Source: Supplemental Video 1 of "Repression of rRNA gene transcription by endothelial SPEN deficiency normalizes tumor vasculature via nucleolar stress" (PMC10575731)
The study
The authors reduce SPEN in cultured human umbilical vein endothelial cells (HUVECs) with a lentivirus carrying a SPEN shRNA, or delete the gene in mouse endothelium, and test what SPEN does in endothelial cell behaviour, blood vessel growth and tumour vessels.

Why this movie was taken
It is the control of a pair. HUVECs were transduced with the nonsense control (NC) lentivirus; the companion movie shows SPEN-knockdown cells. The lentivirus also expresses EGFP (green), which marks the transduced cells and is not a reporter of any activity. Cells were seeded sparsely and recorded on a live-cell imaging workstation under a fluorescence microscope, stated as one image every 5 min. Single panel. The printed clock runs from 0.000 to about 6.150 hours. No scale bar is visible in the frames provided. That this is the NC movie comes from the file's caption number; no treatment label is visible in those frames.

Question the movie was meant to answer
How do control endothelial cells behave over about six hours, as a baseline for comparison with SPEN-knockdown cells?

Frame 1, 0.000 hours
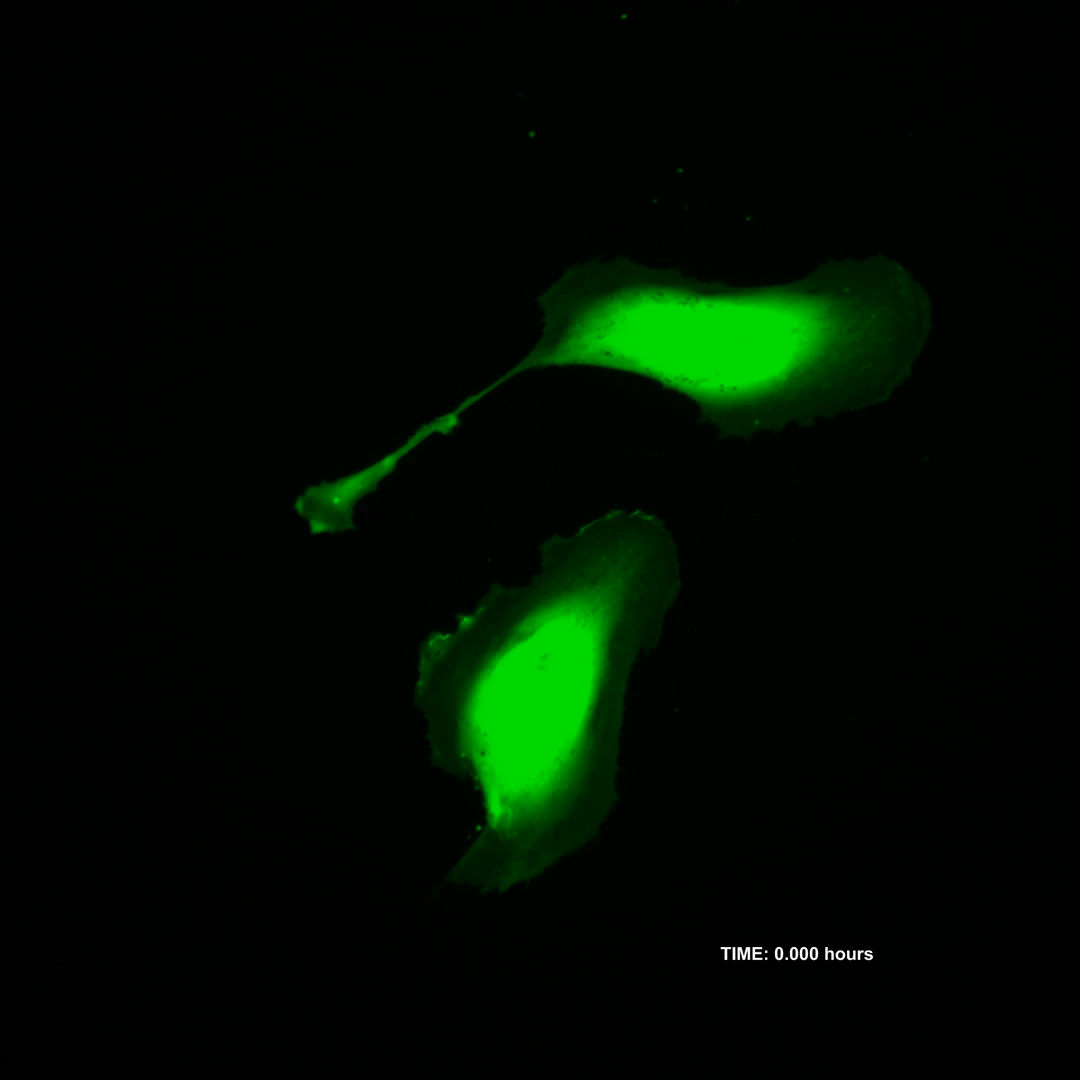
Two isolated endothelial cells from umbilical vein sit on a flat substrate, free of the neighbours and VE-cadherin junctions that would hold them in a monolayer. In sparse culture, such cells usually crawl: Rac- and Arp2/3-driven actin assembly pushes out thin lamellipodia, integrin adhesions grip the matrix, and RhoA-myosin contraction pulls in the rear. New vessels draw on the same machinery. These control cells, with SPEN left intact, set the normal motility and shape changes against which knockdown cells will be compared. Soluble EGFP fills the cytoplasm, so its intensity mainly follows cell thickness; the saturated centre hides the nucleus.

Both cells are already spread and polarised. The upper cell has a broad, thin lamella at the end away from a long, narrow process, with a smooth concave flank between adhesion sites that suggests contractile tension. The process ends in a small spread foot, so it is probably a stretched tail whose rear adhesions have not released, though a single frame cannot exclude an exploratory protrusion. The lower cell spreads thin lamellae around its thick body, and bright, folded margins at its upper end and one flank suggest ruffling, where the edge lifts and thickens. The cells are not visibly touching, and direction of travel is still unknown.

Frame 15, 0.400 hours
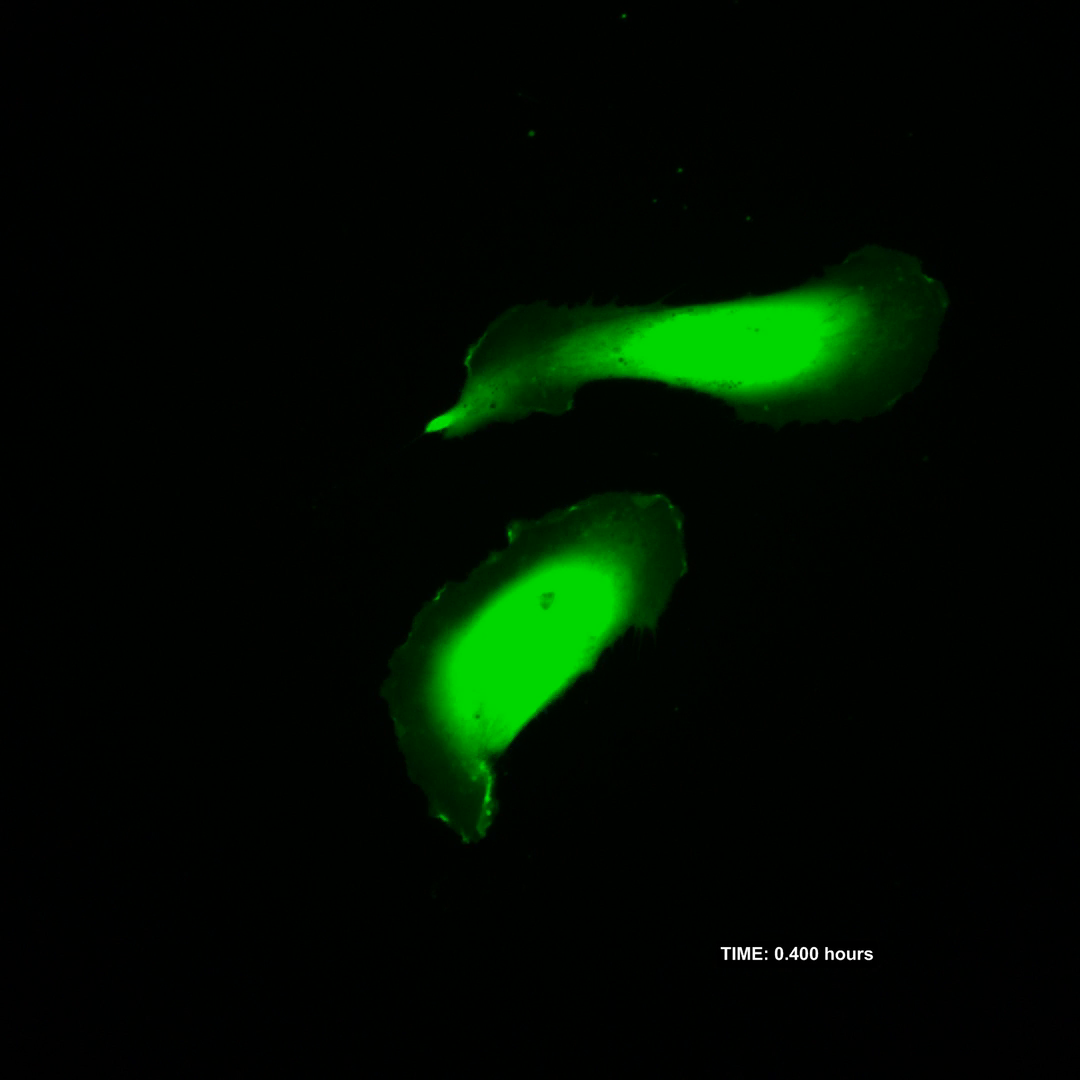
Both cells release old adhesions while building new edge, and the upper cell's process now reads as a trailing tail. Its foot shrinks to a point over the first quarter hour, then the tail shortens rapidly into a thick, bright stub, with EGFP cytoplasm packed into less length. This fits rear adhesions giving way under myosin tension, probably helped by adhesion disassembly. The cell body shifts away from the tail and the opposite lamella advances slightly. Yet new lamella also spreads from the tail's base, so protrusion is not confined to one front; lower tension there might permit it, though spreading began before the fast recoil.

The lower cell repolarises sideways. Its lower lamella withdraws early, leaving spiky retraction fibres, and the flank opposite the ruffles then becomes a nearly straight, lamella-poor edge. The ruffled flank advances, and a new ruffling lobe grows at the lower end. Rac-driven protrusion on one side and RhoA-myosin retraction on the other would explain this turn.

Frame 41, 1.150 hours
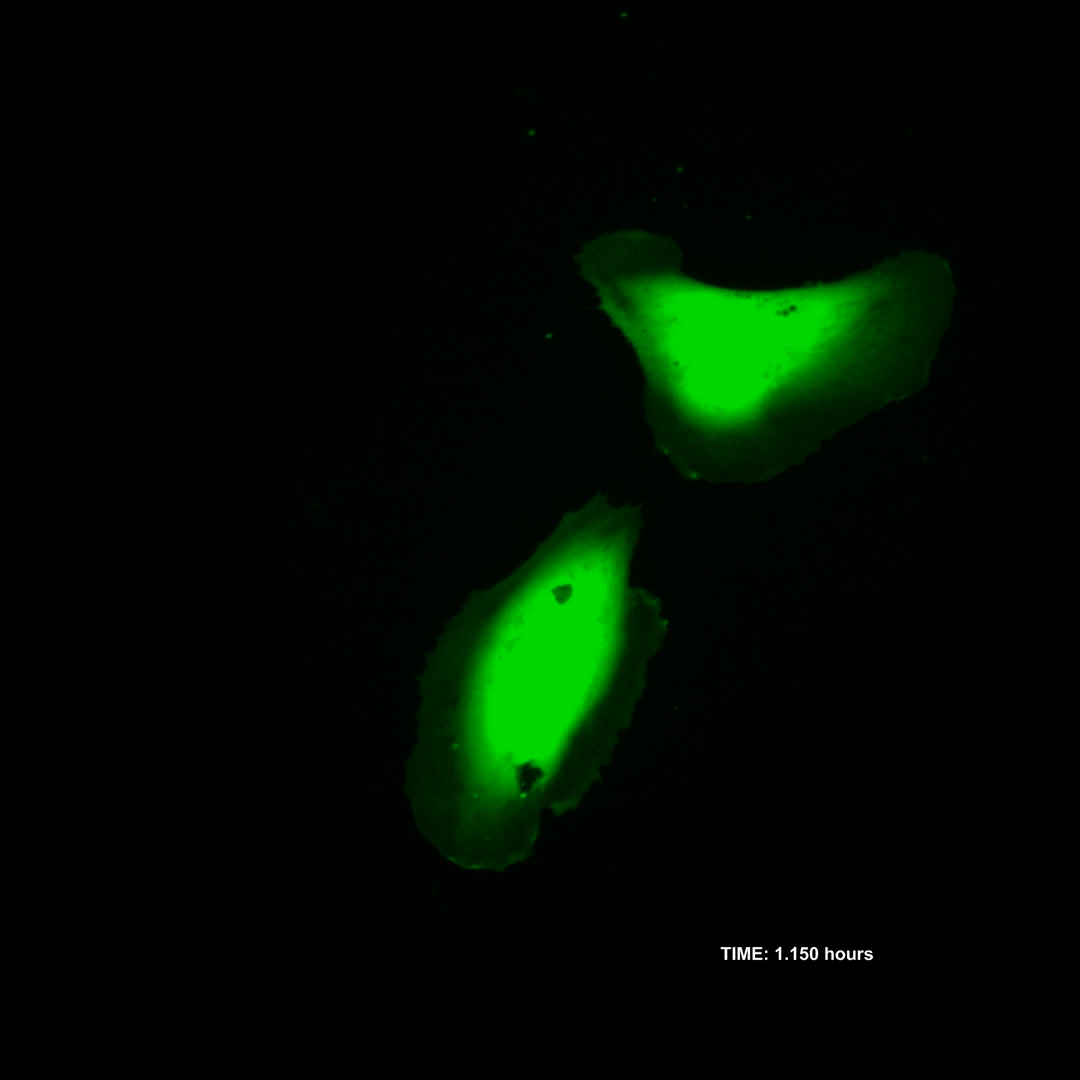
Both cells redirect protrusion into flanks that were quiet, so polarity is turning over faster than either cell travels. The upper cell draws its tail stub into the rear lamella, which ruffles and then retracts toward the body, supporting the rear assignment. From about 0.57 hours a ruffle and then a lamella grow from the flank facing its neighbour, probably by Rac- and Arp2/3-driven actin assembly, and cytoplasm follows. The far lamella barely advances. The cell becomes three-cornered, with concave edges suggesting tension between adherent lobes.

The lower cell's sideways polarity did not last: ruffles break out at the base of its bare flank by 0.48 hours, and lamella spreads up that side. The opposite flank retreats slightly, and the end nearest its neighbour narrows to a spiky point, probably a retraction. Contact repulsion is possible, but no contact is visible and the neighbour's lamella keeps advancing. A persistent EGFP-excluding pocket moves with the thick body and may be a vacuole; another dark spot, beside the new lamella, is probably a gap left between merging protrusions.

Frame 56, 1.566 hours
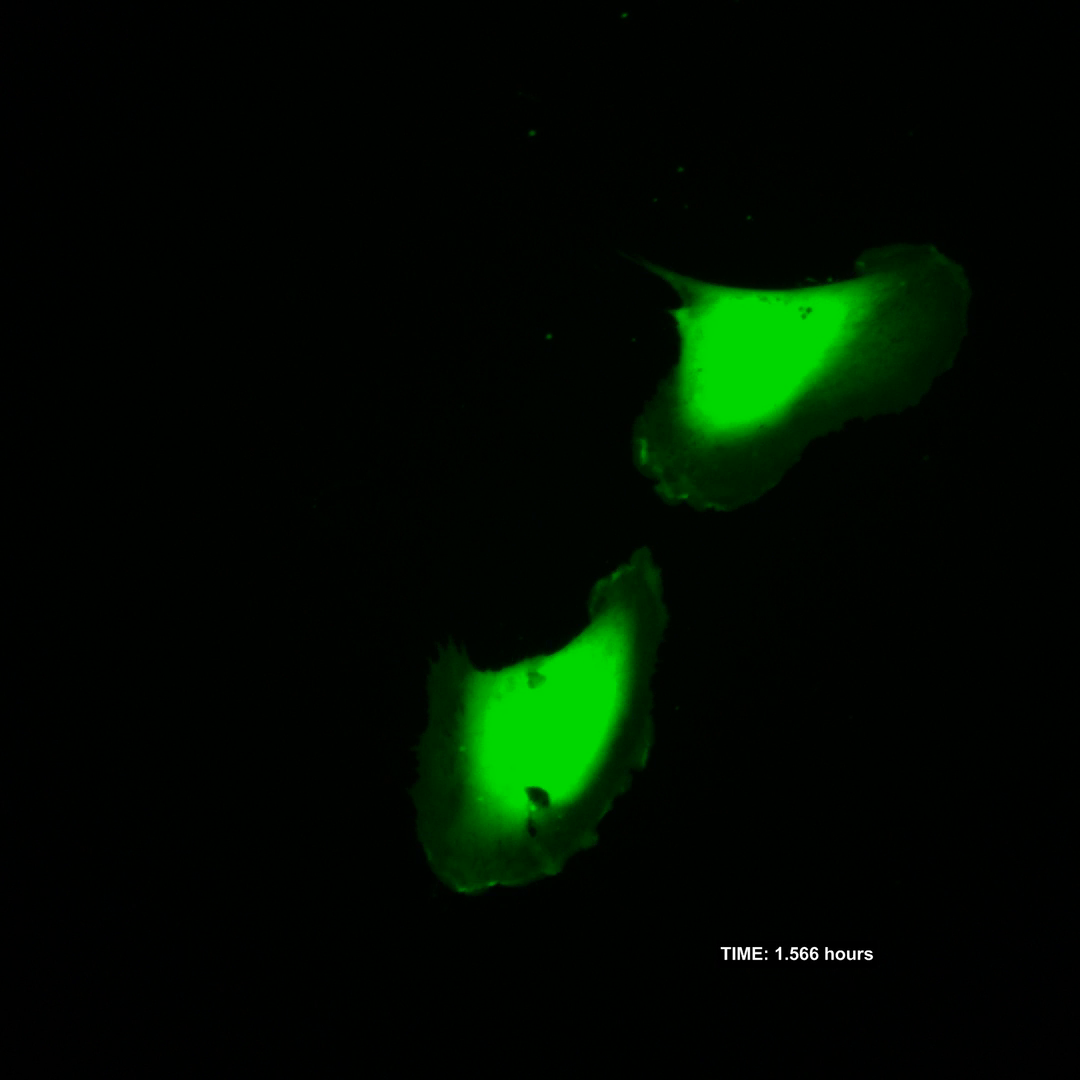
Both cells now clear their old rears, and their bodies shift as well as reshape, though by no more than about a tenth of a cell length. The lower cell confirms that its spiky end was retracting: it thins to a strand by 1.316 hours, then lets go within about five minutes, leaving retraction fibres along a blunt edge that becomes concave. That abrupt release suggests adhesions failing under myosin tension. The thick body moves away, yet the flank lamella beside the lost tip extends toward the neighbour and fills with cytoplasm. This weakens contact repulsion as the explanation; local Rac-driven actin assembly probably sustains the lobe, and the cells remain visibly separate. At the opposite end, the cleft between lamellae closes around dark remnants, supporting the gap reading.

The upper cell's rear lamella shrinks slowly, then collapses to a fine tail after 1.400 hours. Its body shifts away, while the far lamella and the ruffling lobe facing its neighbour both advance, so two protrusions still compete for direction.

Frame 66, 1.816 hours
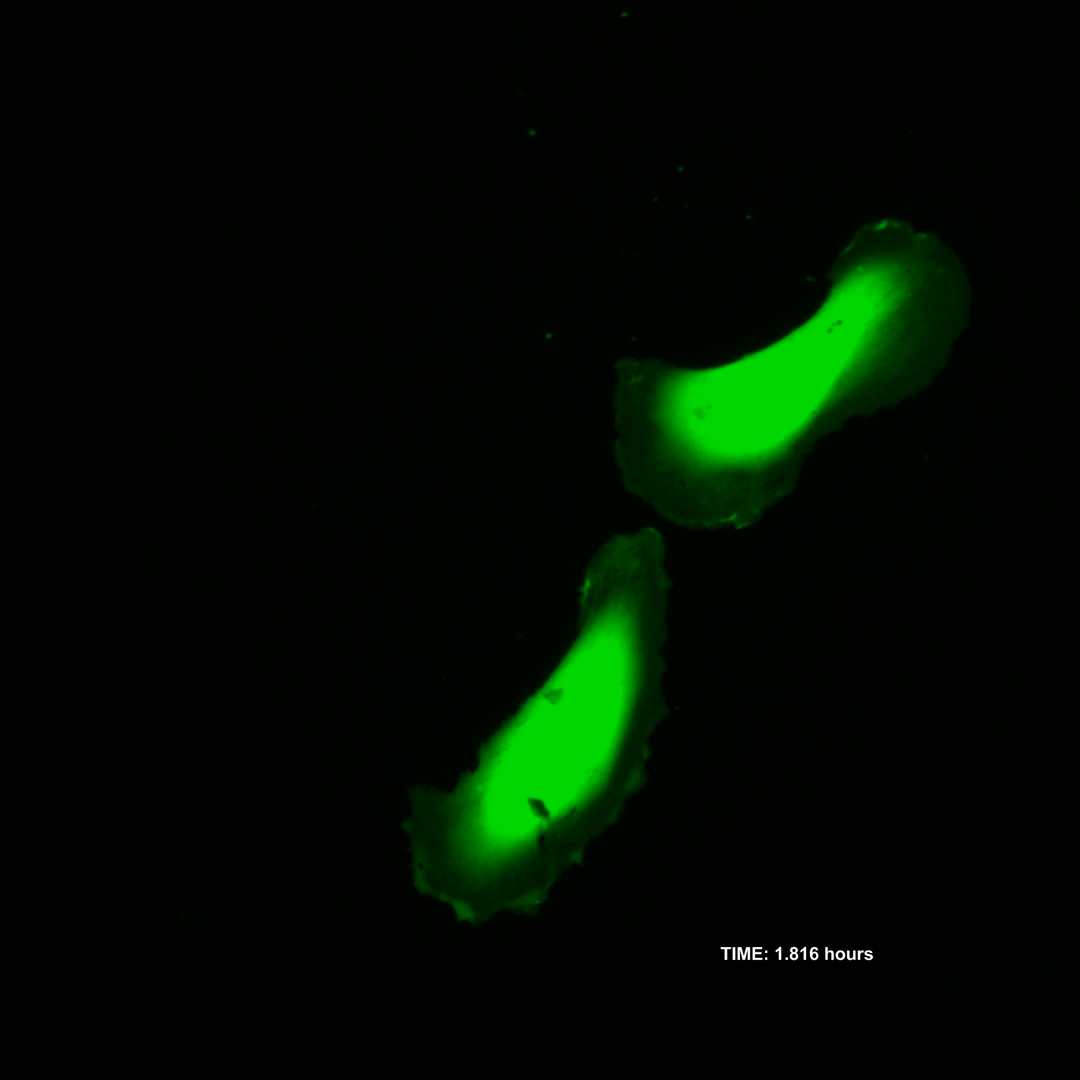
Both cells release their last side anchors and become bipolar, each stretched between two opposing lamellae. The upper cell's tail and the corner holding it are gone by 1.650 hours, one imaging step, as expected when rear adhesions fail under myosin tension. The freed flank straightens, then bows inward while cytoplasm elongates between the lobes. The neighbour-facing lobe fans out, even into ground the old rear had occupied, and the far lamella extends sideways. Neither front wins, and the bodies shift only slightly.

The lower cell withdraws its fibre-edged flank, mainly between 1.650 and 1.733 hours, narrowing into a spindle. Its neighbour-facing tip briefly sharpens, then re-spreads as a broad lobe, probably through renewed Rac-driven actin assembly. The opposite end advances too, but its margin and the adjoining flank turn jagged, suggesting local retraction between adhesions. Only a thin gap now separates the cells; no contact is resolved, and neither lobe recoils.

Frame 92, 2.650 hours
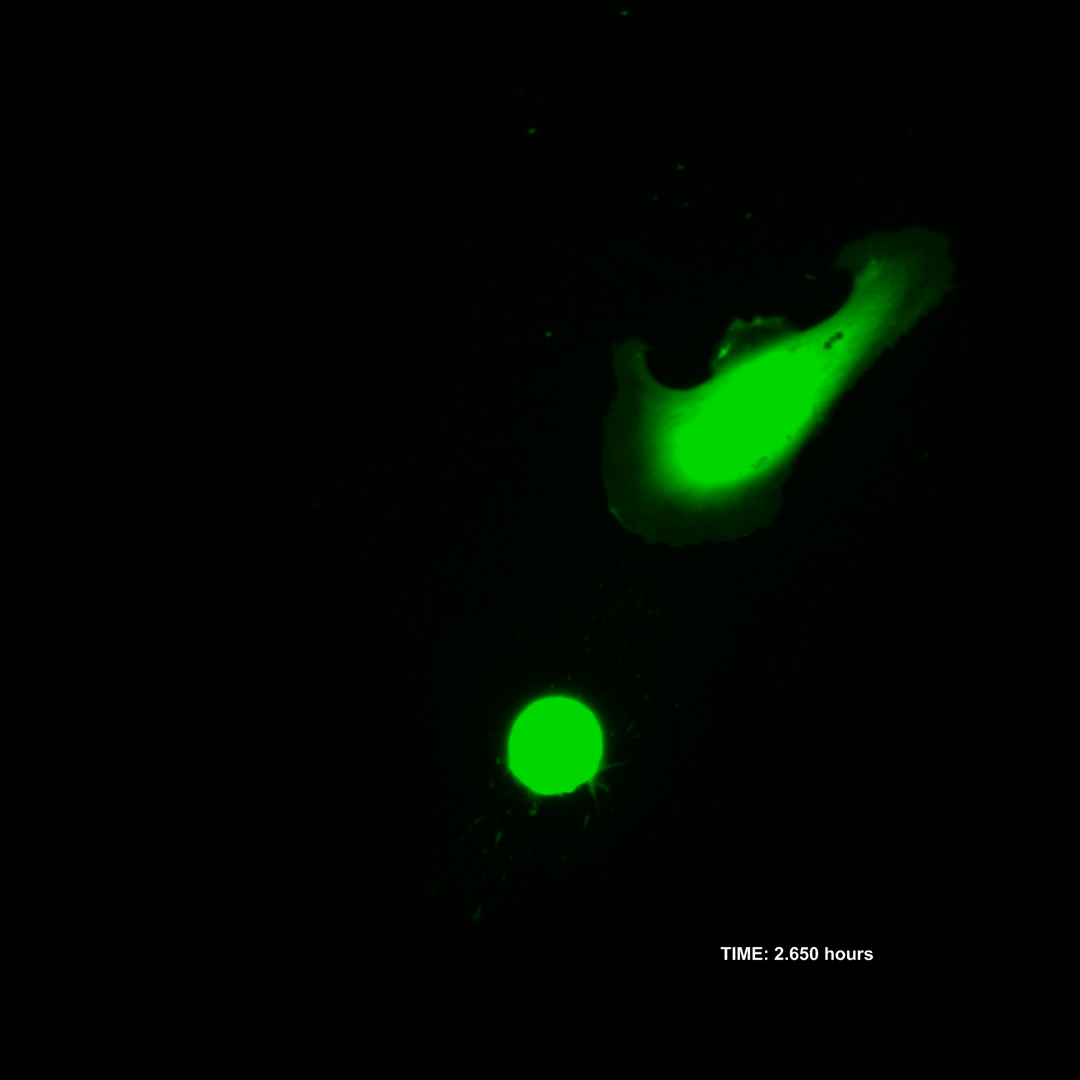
The lower cell abandons crawling and rounds up, most likely entering mitosis. Its margin stays ragged and its far lamella narrows until 2.066 hours; both ends have pulled in by 2.233, and by 2.483 the cell is nearly spherical. It leaves retraction fibres over its former footprint, and a few still tether it. In other dividing cells, CDK1 activity dismantles focal adhesions while Ect2-RhoA-myosin stiffens the cortex, and such fibres help orient the spindle. Retraction from all sides argues against contact repulsion. The smooth, unblebbed, EGFP-retaining sphere makes apoptosis or lysis less likely, but chromosomes are not labelled, so only division would settle it. The jagged edges noted earlier may have been the start of this rounding.

The upper cell keeps crawling. Its far lamella narrows while its neighbour-facing lobe edges forward with the body, so this front is gaining. By 2.483 hours a new ruffle starts from the concave flank, probably through local Rac-driven actin assembly, splitting it into two arcs.

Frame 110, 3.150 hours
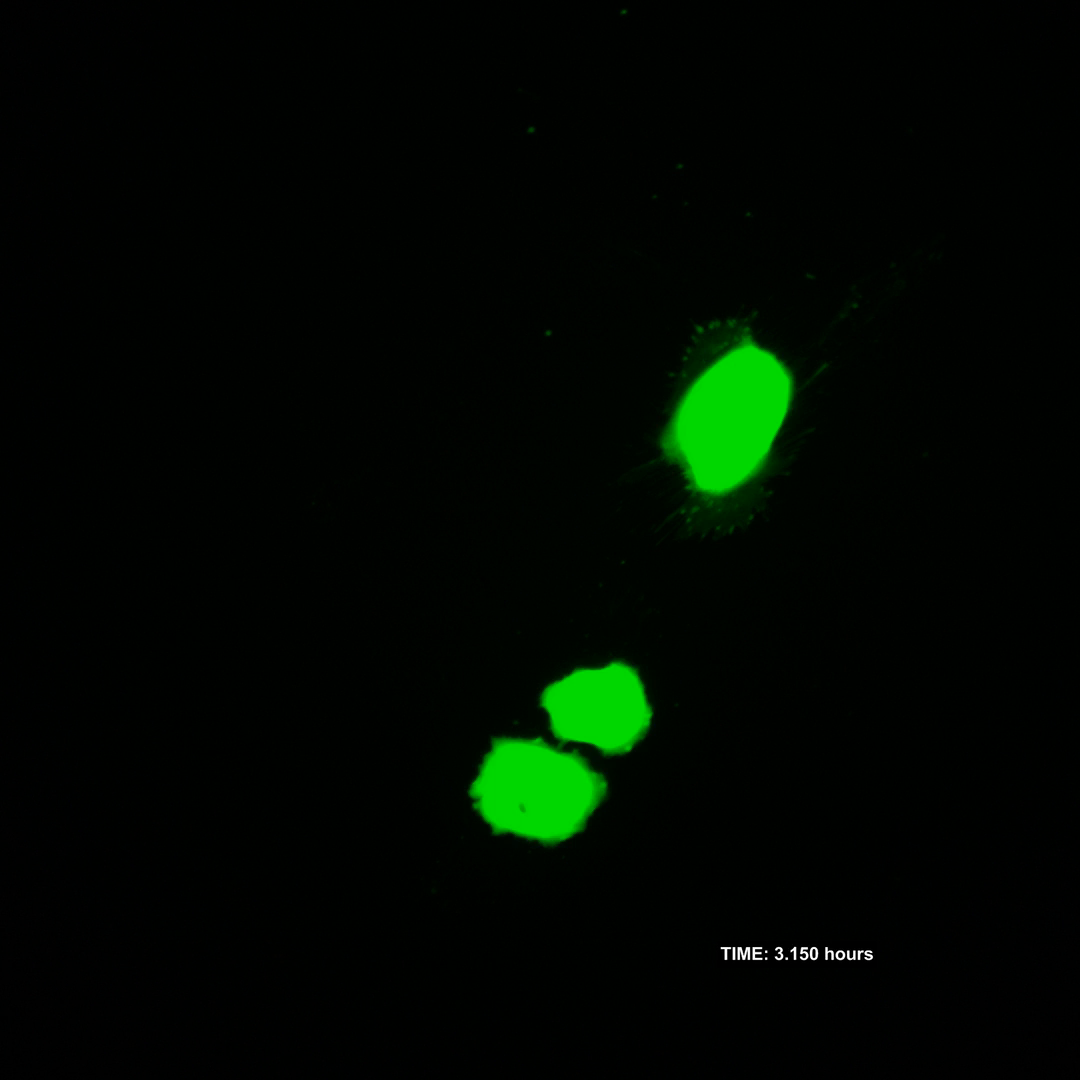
The lower cell divides, confirming mitosis. It stays spherical until 2.816 hours, then elongates by 2.900 with a ragged cortex, as expected when anaphase spindle forces and polar relaxation lengthen a cell. By 2.983 a furrow has pinched it to a neck, presumably through an Ect2-RhoA-driven actomyosin ring. By 3.150 two daughters lie apart, with fine strands in the cleft that may include the midbody bridge, so abscission cannot be judged. They separate roughly along the mother's former long axis, consistent with retraction fibres guiding the spindle. The lower daughter covers more area, but may simply be flatter; both margins are becoming irregular, probably as re-adhesion begins.

The upper cell's flank ruffle fills its concavity while the far lamella thins to a tail. After 2.983 it withdraws on all sides into an ovoid ringed by retraction fibres, probably entering mitosis too, though contractile collapse remains possible. The narrowing I read as one front gaining may therefore have been early rounding.

